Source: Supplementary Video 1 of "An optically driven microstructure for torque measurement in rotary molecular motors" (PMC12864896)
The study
The authors make chiral SU-8 microstructures ("light-mills") on which a focused infrared laser (1064 nm) exerts a torque as well as holding them in place, and use them to study single flagellar motors in live E. coli.

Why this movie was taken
It shows the attachment procedure and a check of it. Cells (strain PL4/HCB1826, cheY deleted so the motor cannot switch direction, with sticky flagellar filaments sheared to stubs) adhere to the glass. Polystyrene beads of 1.59 µm are added; a bead circling a fixed centre marks a motor. A trapped four-armed light-mill (central cylinder 1 µm in radius, arm tips 2.4 µm from the centre) is brought down vertically onto a chosen bead. Brightfield, no fluorescent marker. Printed labels give the trap state ("Trap on", "Trap off"); the view begins wide and ends as a close-up with a 5 µm scale bar. Beads and cells are not labelled; frame interval and playback speed are not stated.

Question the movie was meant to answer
How does the light-mill behave with the trap on and off, and is it coupled to the motor?

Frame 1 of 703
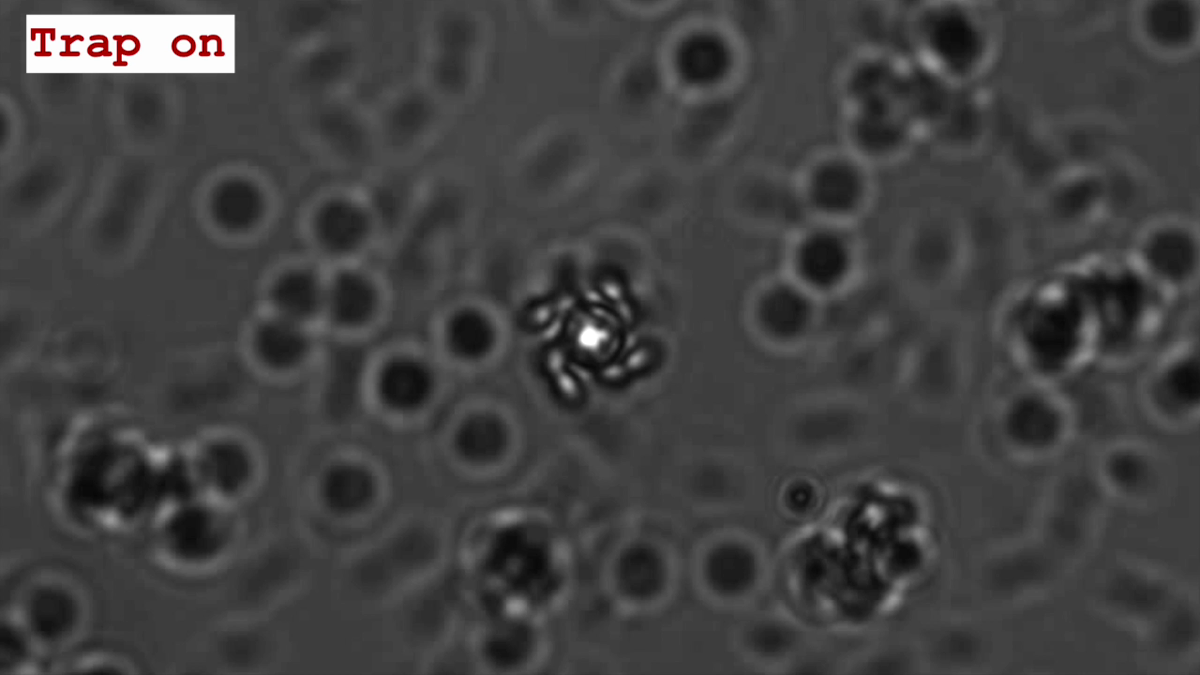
Each rod-shaped E. coli cell stuck to the glass carries flagellar motors, rotary machines built into its envelope. From other work, ions (protons in E. coli) flowing inward through the MotA/MotB stator units push on the rotor's FliG ring, and the torque passes through the hook to the filament. Here the filament is a sticky stub, so a bead that binds it becomes the motor's load and is carried around a fixed point. Without CheY, the signal that reverses the motor, rotation should stay counterclockwise, giving a steady direction to work with or against. The experiment will test whether an optically driven rotor can be joined to such a bead, so that external torque reaches a living motor and the motor in turn can move the rotor.

At this moment the light-mill is held by the trap and does not yet appear to be coupled to a motor. Its four arms are sharply focused while the cells are faint, blurred rods and the beads defocused dark discs, so it probably sits above the surface layer. Several single beads lie nearby, but a still frame cannot show which are circling, and therefore which mark working motors, nor whether the mill itself is spinning.

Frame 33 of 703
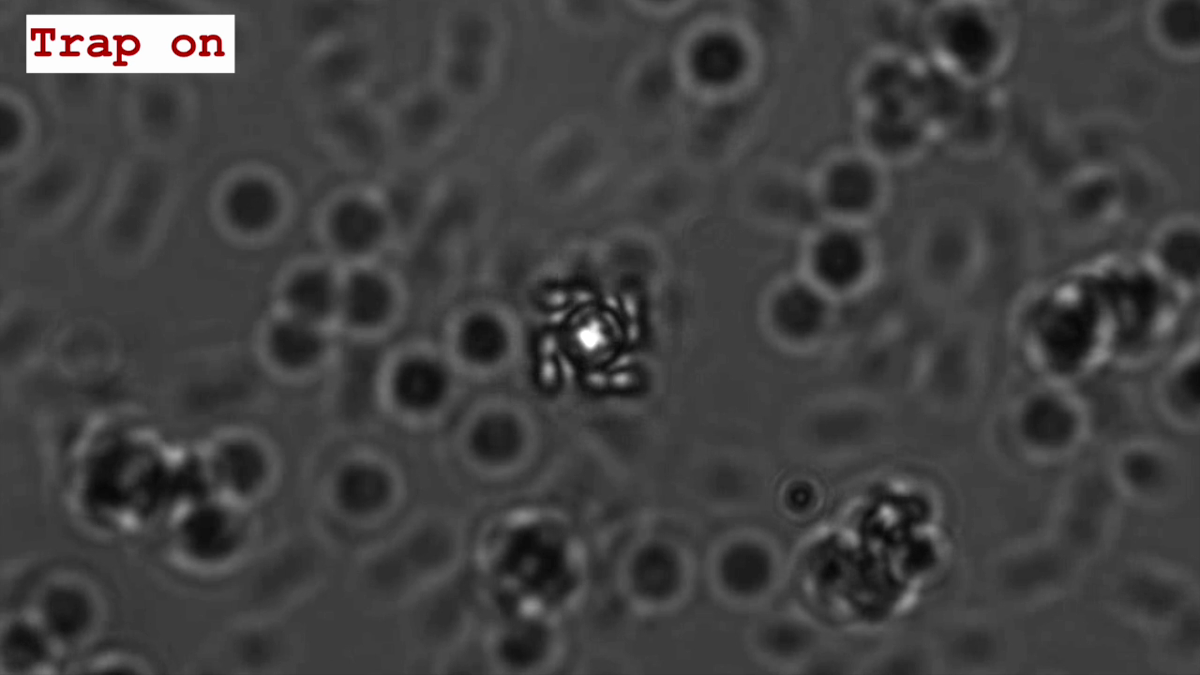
The bead nearest the light-mill probably marks a working flagellar motor. With the sample still, its successive positions fall on a ring about 0.1 µm in radius rather than filling a disc, as expected if a motor carries it around a small orbit; a slack tether jostled by heat would fill the middle too. The closest neighbours move several times less. The positions jump around the ring irregularly, so direction and speed are not resolved. The still neighbours are probably stuck to glass or cell bodies, or bound where no motor turns them.

The mill turns at a very regular pace about a fixed centre, with no bead attached, so the laser is almost certainly spinning it. Fourfold symmetry hides the turn at first sight, but slight differences between the arms show that each two-frame step is about 57° clockwise as displayed, or its equivalent, 303° counterclockwise; whole turns could also be skipped. Late in the interval, the cells and beads all shift together by about half a micrometre while the mill stays put, so the sample is being moved to bring the candidate motor closer. The two are still separate.

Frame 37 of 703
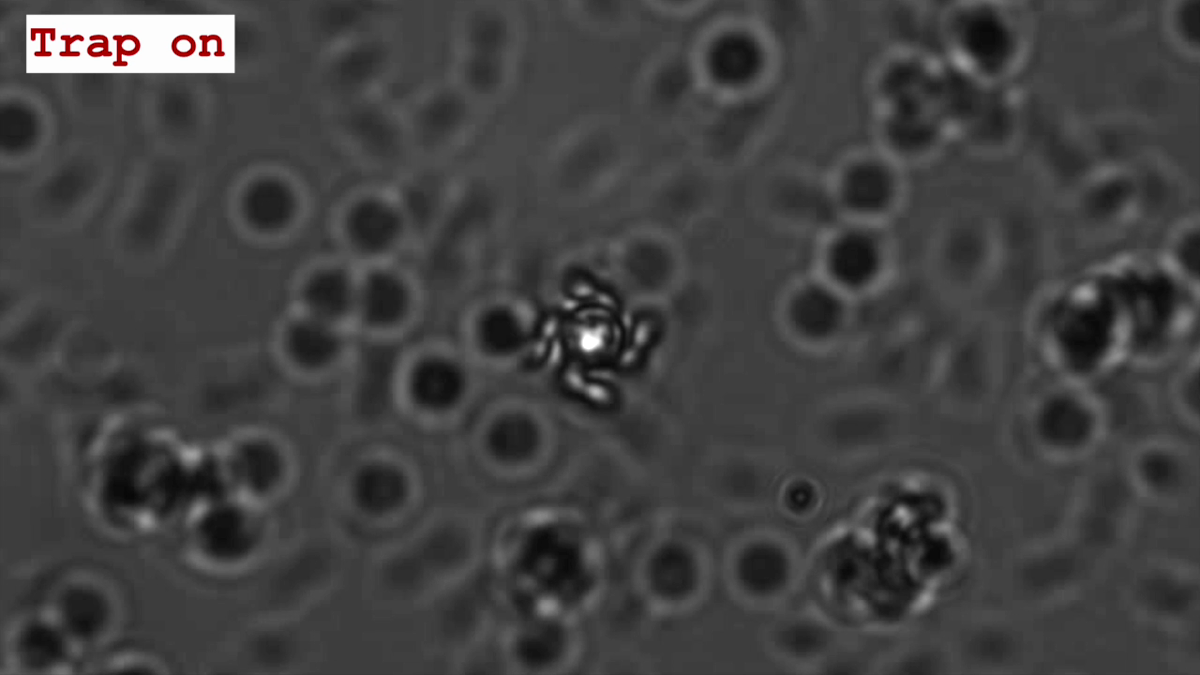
The candidate bead keeps moving on its own, which supports a turning motor beneath it. As all the cells and beads travel together toward the mill by about another 0.5 µm, this bead also moves by roughly 0.2 µm relative to them, and its neighbours do not. A stuck bead would have followed the sample exactly. This is still only a fragment of an orbit, so it shows neither direction nor speed, and an arm now edging over the bead makes its position less certain.

The sample continues to slide under the trapped mill, which stays near its centre and makes two more regular steps of about 60° clockwise as displayed, if no turns are skipped, so the laser is still spinning it freely. The bead now lies about 3 µm from the mill's axis, so the arm tips overlap its edge in projection. That is probably not contact: the mill's step is unchanged, and it remains sharp while beads and cells stay blurred, suggesting it still sits higher. Coupling will require the mill's axis to be centred over the bead before it is lowered.

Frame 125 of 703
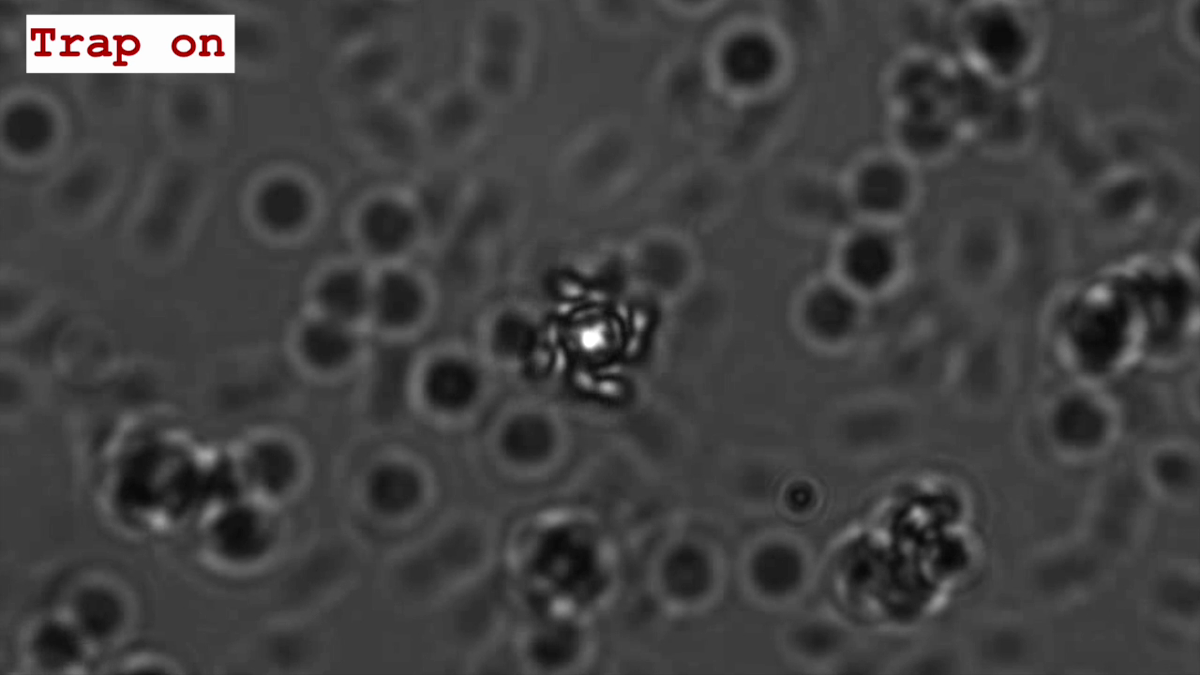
The candidate motor probably keeps turning its bead while the approach pauses. The adherent cells and beads slide about another 0.4 µm early in the interval and then stop. With the sample at rest, this bead still appears to shift by roughly 0.2-0.3 µm while its neighbours hold their places. That makes sample movement a poor explanation and fits a bead carried around a small orbit by a filament stub. The arms now partly overlap the bead and make its position harder to judge. Thermal wobble on a slack tether, or flow stirred by the mill, could also contribute.

The mill keeps turning about its fixed centre in the same regular steps as before, about 57° clockwise as displayed per two frames if no turns are skipped, while its axis still lies nearly 3 µm from the bead. The step does not change as the arms overlap the bead, so nothing is braking it. It stays in sharper focus than the cells and beads, with no sign of descent. The motor and mill therefore still appear mechanically separate, and this steady spin is what the laser does to an uncoupled mill.

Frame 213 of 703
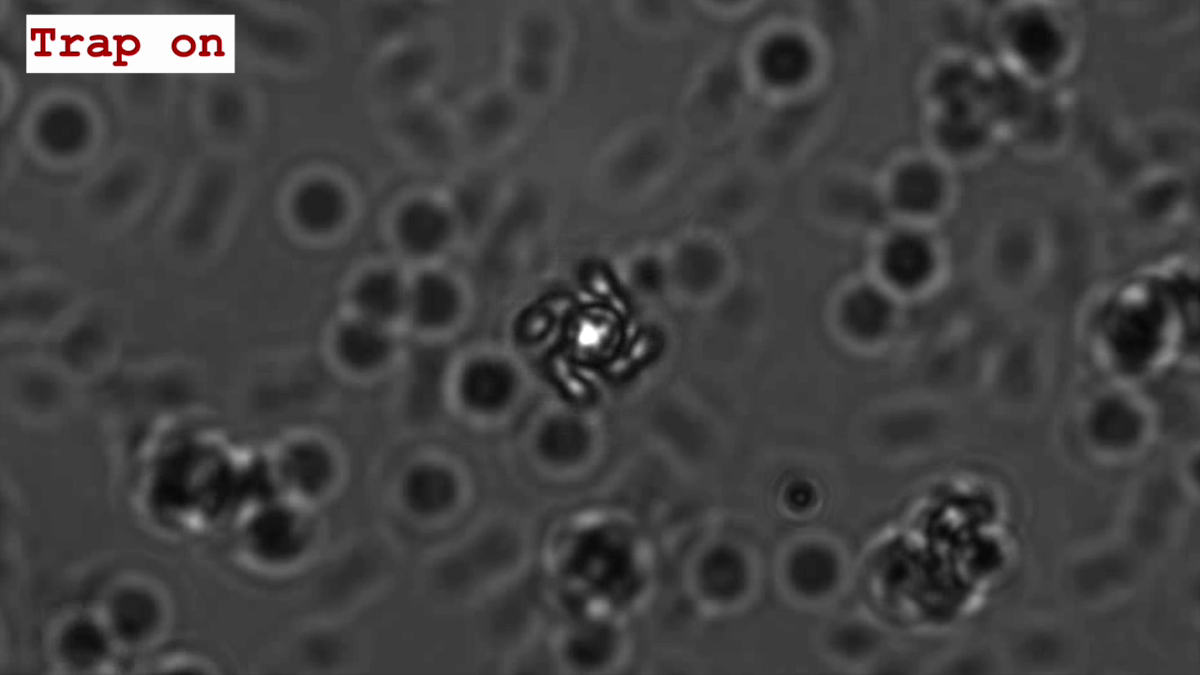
The motor-bearing bead has been carried beneath the light-mill's footprint, but its motor and the mill still show no sign of coupling. The cells and beads stay still at first, then move together by about 1.1 µm in two closely spaced steps before stopping. The bead passes behind an arm and shows only as a dark round patch under it, about 1.5 µm from the mill's axis, so alignment is incomplete. With the bead covered, its motor's activity cannot be judged.

The mill goes on turning in its regular steps through the pause and the slide, about 56-57° clockwise as displayed per two frames if no turns are skipped. The step barely changes as an arm sweeps over the bead, so the bead neither catches the arm nor drags on it measurably. The laser is still driving an essentially free mill, and its sharp focus still favours a height above the cells.

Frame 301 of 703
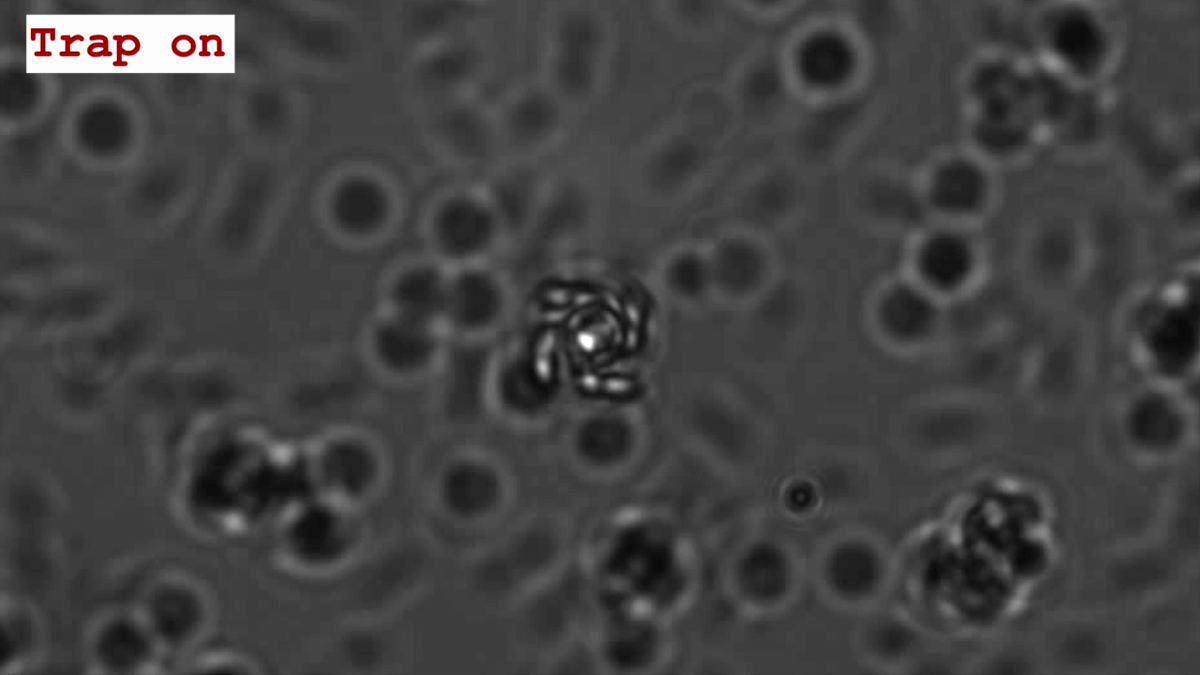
The sample is carried another 1.2 µm or so past the trapped light-mill, placing the candidate motor almost under the mill's axis. The adherent cells and beads are still at first, then advance in steps with short pauses. The dark patch of the candidate bead moves from beneath an arm to beneath the central cylinder; if it has followed the sample, it is now within about 0.4 µm of the axis. As it arrives, the bright spot in the core shrinks and moves off-centre, probably because the bead now lies in the light path. Its motor's activity cannot be seen. Another bead now lies under an arm tip, about 2.5 µm from the axis. Like its visible neighbours, it follows the sample without a clear orbit, so it gives no sign of a working motor.

The mill's axis stays fixed, so there is no firm bond to the surface bead. It keeps turning steadily, but the apparent clockwise step falls slightly, from about 57° to about 53° per two frames. Drag or disturbed light from the bead beneath could do that; it is not yet evidence of motor torque. Its sharp arms still suggest it has not been lowered.

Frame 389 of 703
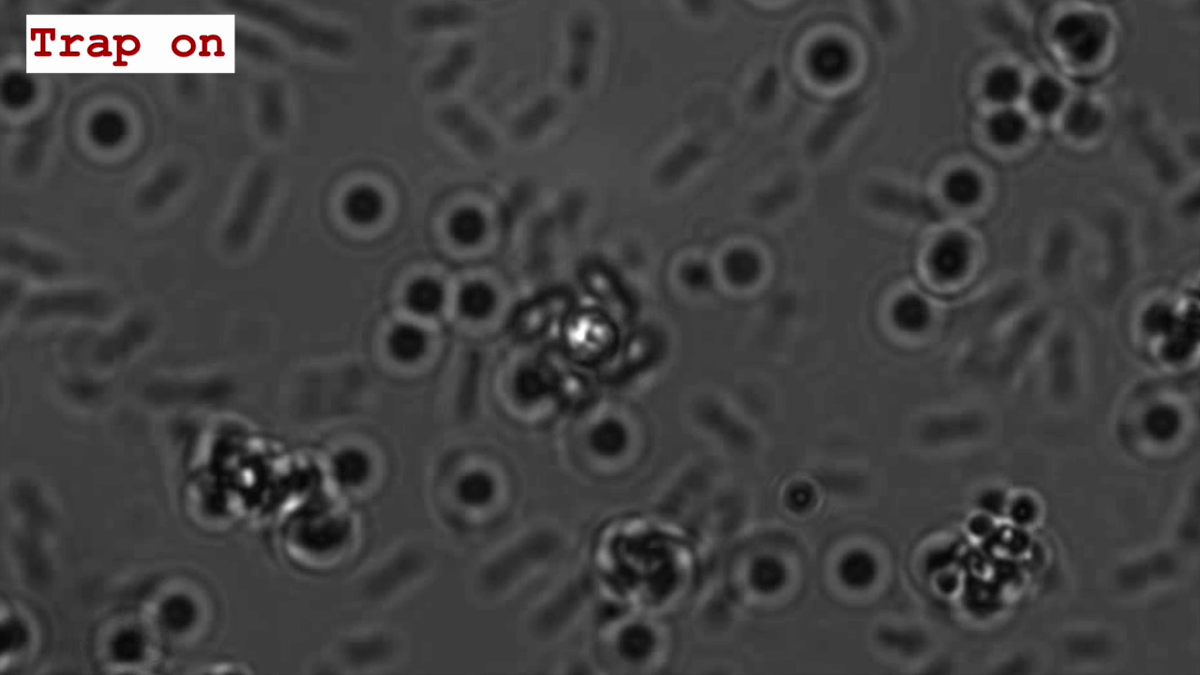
The light-mill is probably being lowered onto the motor's bead, and its rotation changes as it arrives. The adherent cells and beads move sideways by only about 0.1 µm early on, then stay put. In the second half they sharpen progressively, while the mill stays crisp at first, as expected if trap and focus descend together. Near the end its arms blur and its central cylinder looks different, which fits a bead or cell stopping the mill slightly above the descending focus, though tilting could look similar.

Until then the mill turns steadily, about 52° clockwise as displayed per two frames if no turns are skipped. As the arms blur, the step falls within about ten frames to an irregular 6-33°. The abrupt change at the moment of apparent contact argues that something now acts on the mill besides the laser: the motor through the hidden bead, contact with the bead under the arm tip, or drag near the surface. The axis stays fixed by the trap. The bead under the arm tip is clearer, still off-axis and without an evident orbit. Contact is therefore likely, but this interval alone cannot say which of these loads the mill.

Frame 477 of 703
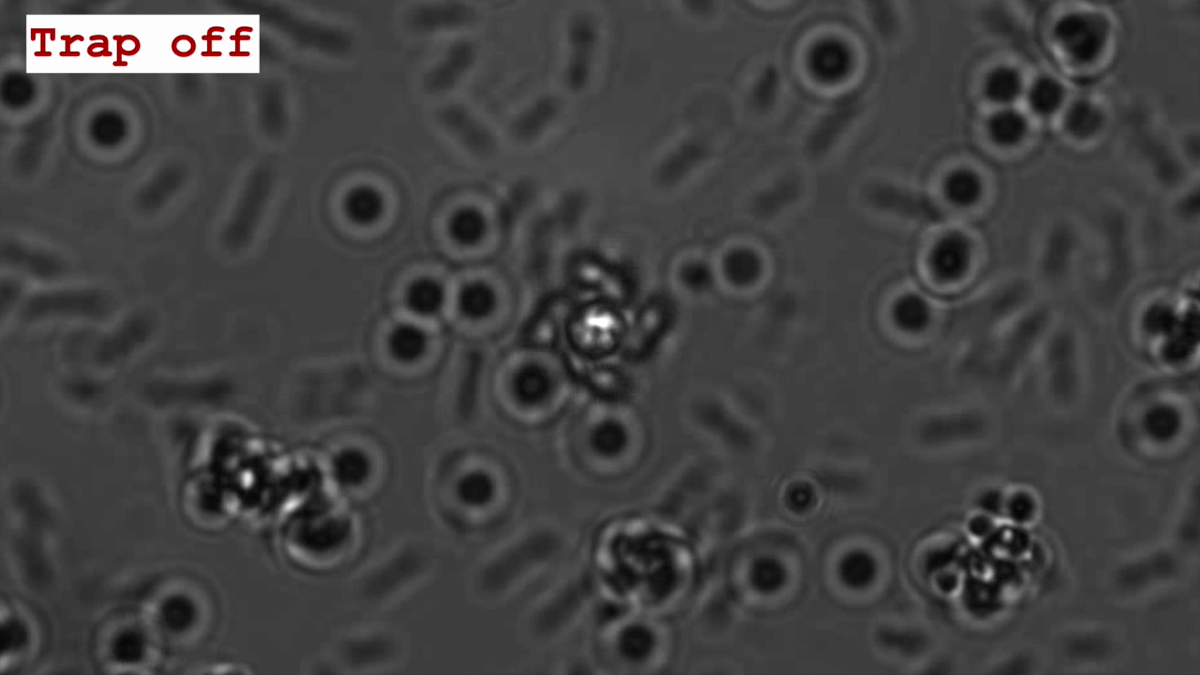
The trap first stops the light-mill, and when the laser goes off the flagellar motor very probably takes it over. With the trap still on, the lowered mill turns unevenly, about 19° clockwise as displayed per two frames if no turns are skipped. At about frame 425 it stops dead, and for some 18 frames keeps its orientation within a few degrees while a loose bead elsewhere goes on jiggling. The picture is therefore live: laser and motor torque are probably balanced, or an arm is caught. Stall under a balancing external torque is known for E. coli motors held by magnetic tweezers (PMC5339722).

The label changes to trap off at about frame 439, and within about six frames the mill turns counterclockwise as displayed, about 33° every two frames. Its axis leaves the trap centre and circles about 1.4 times around a loop roughly 0.5 µm in radius, with the core's bright side moving around in step. The likely explanation is that the hidden bead has stuck to the mill off its axis, so that hook and stub swing and tilt both. Orderly turning is hard to explain by thermal motion. The bead beside it stays fixed as the arms pass, so it is not the pivot. Before lowering, the trapped step was about 52° clockwise; the change to 19° is close to the motor's own 33°, as if its rotation were now added, though drag and skipped turns leave that a guess.

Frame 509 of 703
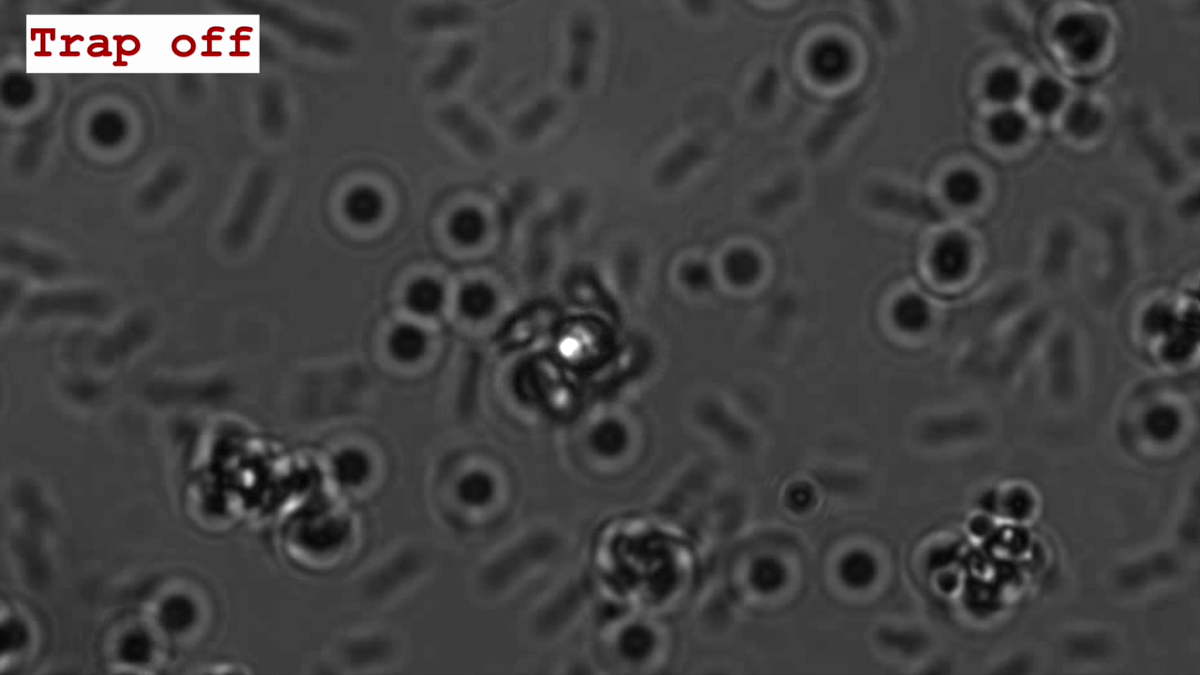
The flagellar motor is very probably still driving the light-mill, because the trap is off and the mill circles in order. Its axis moves around a loop about 0.5 µm in radius, always in the same sense, counterclockwise as displayed, completing nearly one and a half loops at one per 22 frames or so. The arms advance about 33° every two frames, the same pace as the orbit. These small, even steps make hidden faster turns unlikely, and thermal wobble would not keep such order.

The bright core shifts off-centre at similar points in successive loops, so the tilt follows the orbit. That fits a mill stuck off-axis to the hidden bead and swung by a flexible hook and stub. Steady progress without reversal is what a CheY-less motor should give. The neighbouring bead stays put as arms sweep over it, so obstruction does not stop the mill. Without playback speed, the torque cannot be estimated.

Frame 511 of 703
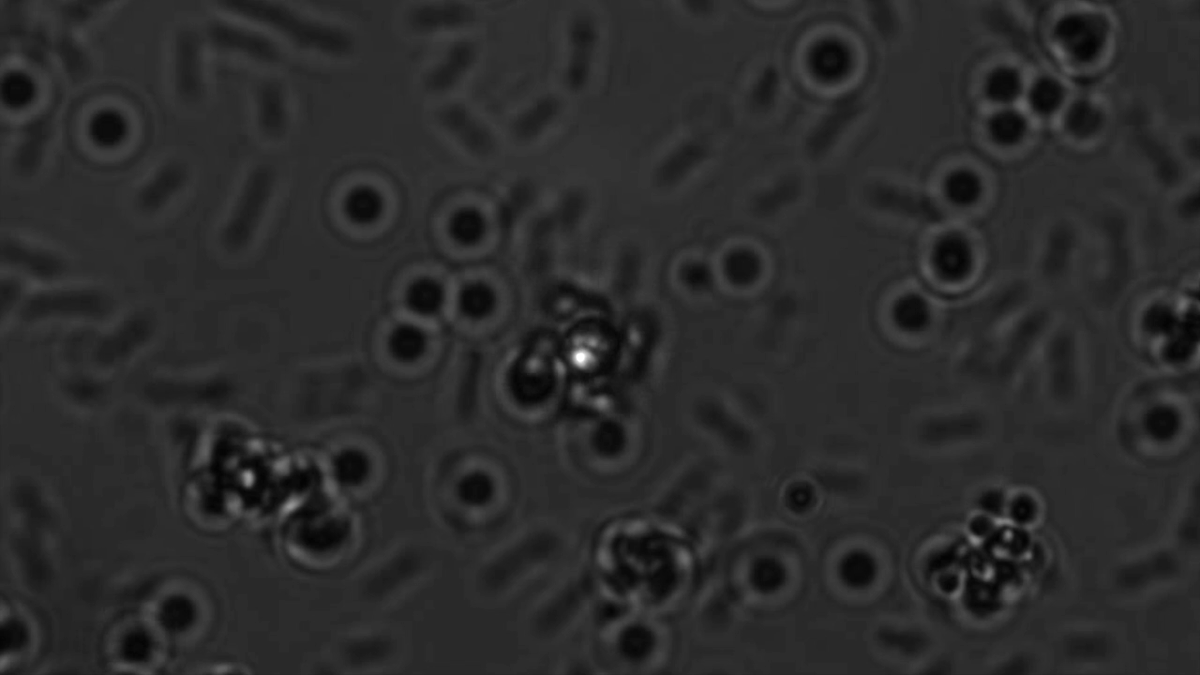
The flagellar motor is probably still carrying the light-mill around in the same counterclockwise sense as displayed. In just two frames the arms advance by about 33°, with the one over the neighbouring stuck bead swinging clear and exposing more of that bead. The bright core shifts by about half a micrometre, partly because the tilt changes along with the orbit. A loop every 22 frames predicts about 32° in this time, so the pace is unchanged. The tilt blurs the outline and makes the angle approximate, and one short step alone could not exclude thermal motion.

The surrounding cells and beads hold their places, so neither sample movement nor flow explains the mill's step. The whole field darkens evenly as the label disappears, which is an editing fade and says nothing about the motor's state or whether the trap is back on.

